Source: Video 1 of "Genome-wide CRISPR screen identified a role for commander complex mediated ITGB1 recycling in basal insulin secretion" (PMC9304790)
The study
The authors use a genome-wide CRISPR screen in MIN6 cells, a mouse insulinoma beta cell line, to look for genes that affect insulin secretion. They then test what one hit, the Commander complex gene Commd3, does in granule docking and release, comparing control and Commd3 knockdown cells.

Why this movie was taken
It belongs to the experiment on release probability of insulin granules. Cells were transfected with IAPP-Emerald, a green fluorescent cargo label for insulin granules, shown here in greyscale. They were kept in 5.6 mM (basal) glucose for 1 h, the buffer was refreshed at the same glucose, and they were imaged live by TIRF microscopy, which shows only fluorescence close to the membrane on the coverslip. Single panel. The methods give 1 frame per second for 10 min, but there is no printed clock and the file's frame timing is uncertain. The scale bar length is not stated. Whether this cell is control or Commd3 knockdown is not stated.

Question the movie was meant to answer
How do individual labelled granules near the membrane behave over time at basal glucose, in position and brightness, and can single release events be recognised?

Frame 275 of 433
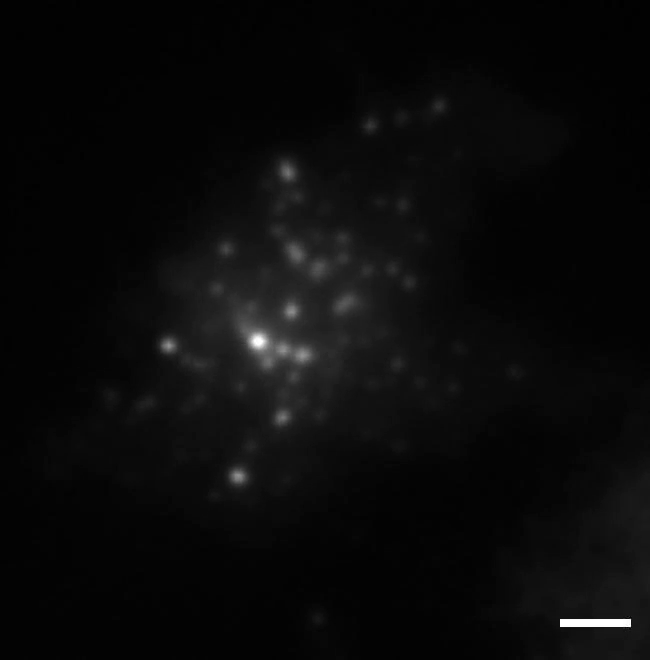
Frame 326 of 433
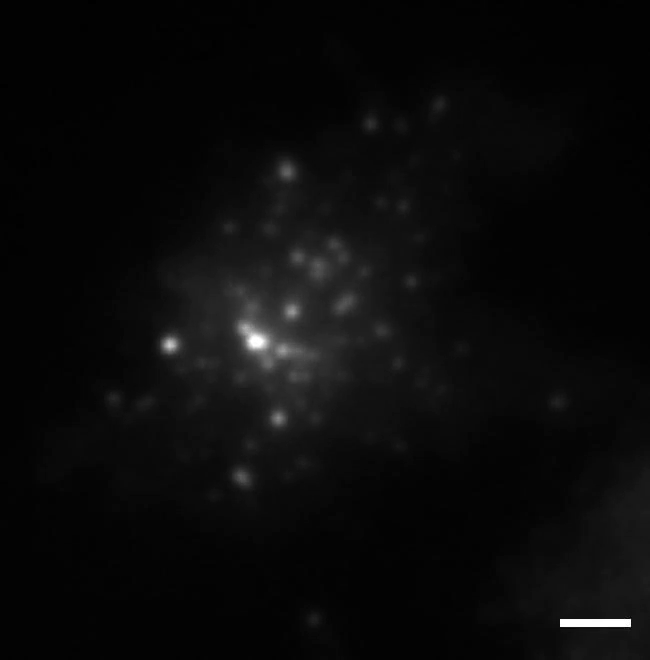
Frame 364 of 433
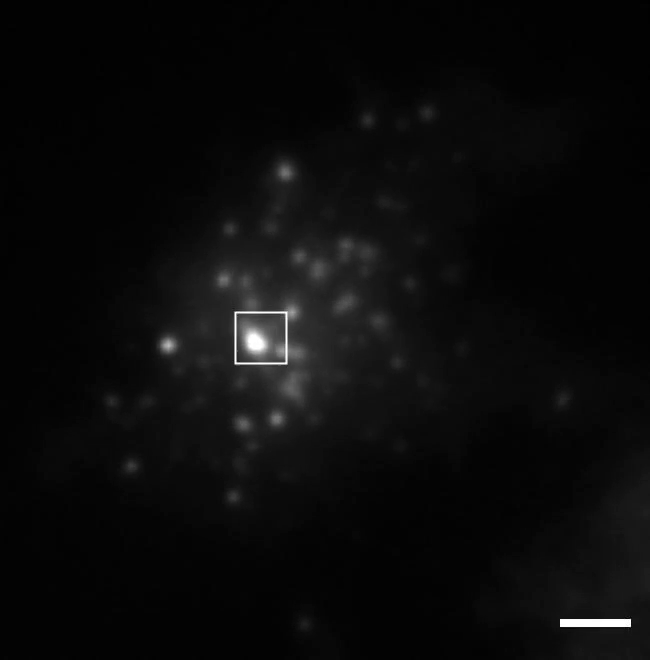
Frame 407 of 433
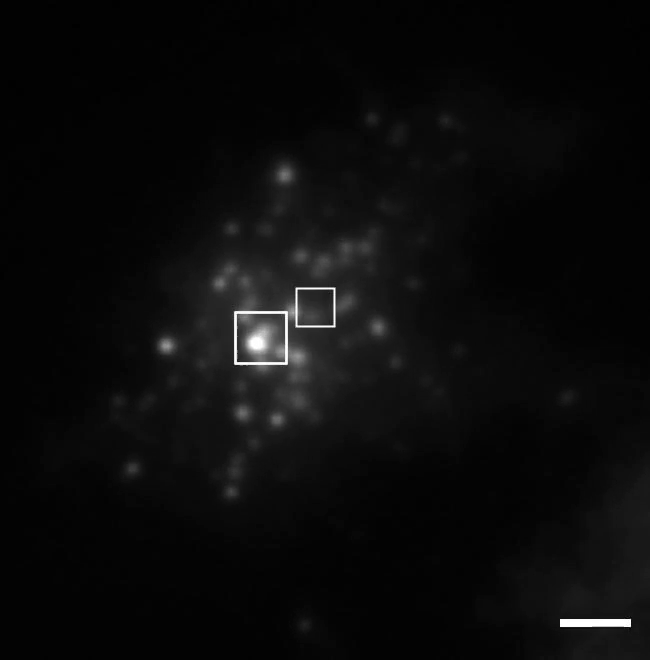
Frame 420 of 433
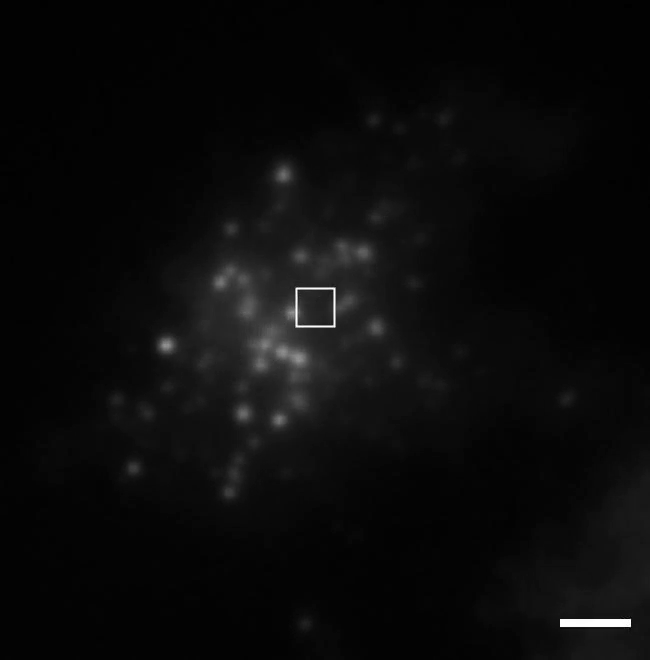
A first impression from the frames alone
One central site switches on within one image, outshines every other granule for about 160 file frames, then switches off within one image. Seen: the chain's upper body is ordinary at 247, the brightest spot in the cell by 260, clipped and compact through 395, and absent by 420 (notes: jump at 253, loss between 412 and 416). Known: a docked acidic granule should neither gain this much signal at once nor hold it after ordinary full release, and Emerald brightens on neutralisation. Inference: this may be a fused or pore-open granule that keeps poorly soluble IAPP cargo in a neutral lumen and discharges late, or a multigranular body that docks and then leaves. A long-lived retained-cargo state at basal glucose would change how release is counted.

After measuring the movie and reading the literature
Bright granule waits half a minute, then empties
In one cell, one spot brightens in a single image, stays brightest for 39 images (about 39 seconds if the paper's rate applies), then is lost while a faint glow spreads under the cell for one image, as if it had emptied its cargo; the paper already shows this spot as its example release event.

The decisive tests of the first reader's idea (pH-insensitive label, acid pulses, depth ratio) cannot be run on this movie. One event in one cell can be described, and its cause only partly tested.

The observation holds. The 433 file frames are 103 images, so the bright state lasts 39 images, about 39 s by the second labels of Fig. 5E. At file frame 253 a spot in the central chain doubles in one image without changing place or width and becomes the brightest granule in the cell. It is flat for 14-15 images, then grows and elongates as a neighbour overlaps it. The core vanishes at 416 and a residue by 420. Against the first reader, it is not compact throughout and the loss takes two images. The peak is clipped, but unsaturated flanks rise too.

The ending looks like real discharge. In the image where the core is lost, a diffuse glow covers the cell footprint and is mostly gone one image later (z 8.3, -6.7; no other transition above 2.5). The neighbouring cell and 27 other granules do not brighten, so a lamp or focus step is excluded. Released fluorescent protein in the cleft under a MIN6 cell has been described. Two points count against this reading. Only 1 of 7 losses tested shows a glow, and the largest of the others, about 60% of this light, should have shown one. The glow is asymmetric, and its sum exceeds the clipped loss. Thus the glow singles out this event; it does not show that sudden losses in general are releases.

The beginning stays open. A pore would neutralise the lumen and brighten an EGFP-like label 2-3 fold. Approach or arrival would do the same, and one other site switched off at 86 and on at 90 without glow. Two other rises match this one in size. Reported flashes with NPY cargo average 0.87 s, so 39 s of open pore with retained cargo would be exceptional; long pHluorin spots in MIN6 are read as resealed granules. Approach, overlap with neighbours and later release is the more economical account.

The paper boxes this site and prints it as its example of exocytosis. It plots but does not discuss the long bright phase. What remains is a small open question about one granule, not a new state.

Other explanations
1. Pore-open granule holding neutral cargo from 253, late discharge (first reader). For: x2.2 within the 2-3 fold rise quoted for EGFP/Venus (PMC4474633); same place and width. Against: release times average 0.87 s in controls, flashes 'several seconds' (PMC6557626); part of the later signal is a neighbour; approach gives the same rise. About 0.17.
2. Departure from the TIRF field at 416. For: 6 of 7 tested losses have no glow, so departures, or releases too weak to see, are usual here. Against: departure does not make a glow. About 0.12.
3. Multigranular body or granule-granule fusion. For: brightness, growth from 317, residue lost one image later. Against: unresolved overlap looks the same. About 0.35, compatible with the main explanation.
4. Artefact. Box appears at 364, after onset, and was masked; the steps lie between distinct images; neighbour cell and other granules exclude a lamp or whole-cell focus step; clipping hides plateau changes. About 0.03. A one-image cell-wide signal unrelated to this loss but coinciding with it is a further small possibility.

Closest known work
Nearest: PMC9304790 (source, opened), the same event in Fig. 5E.
PMC6557626 (opened, passages): NPY cargo brightens, then is lost; 0.87 s average, K+ stimulated. Same order of events; here 39 images, basal glucose.
PMC4474633 (opened, passages): EGFP/Venus rise 2-3 fold on neutralisation. Same size of rise.
PMC5661106 (opened, passages): MIN6, VAMP2-pHluorin spots over 10 s, some tens of seconds, without spreading, read as kiss-and-run. Similar duration; membrane label, ends by re-acidification.
PMC5404835 (opened, passages): MIN6 TIRF, released fluorescent protein visible in the space between cell and coverslip. Same kind of glow; seen with tolbutamide, not without.
PMC8083903 (opened, passages): kiss-and-run and kiss-and-stay without plateau; differs.
PMC11795275 (opened, passages): multiple or longer flashes called compound exocytosis, stimulated.
Left as new: only the glow at 1 of 7 losses at basal glucose, and the unsettled state of this granule before release.

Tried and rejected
Repeated file frames as cause of the steps: rejected. Gaussian amplitudes after 317 not used (clipped, elongated). First step ranking included drawn boxes and lateral moves; my earlier statement that several sites step as strongly is narrowed to 2 others after removing these. Median ring profiles were too coarse to show the glow. No diffusion constant fitted, since the glow is asymmetric. Glow as a general sign of loss: came out against, 1 of 7. Three literature searches on IAPP cargo, retention and basal release gave no nearer report.

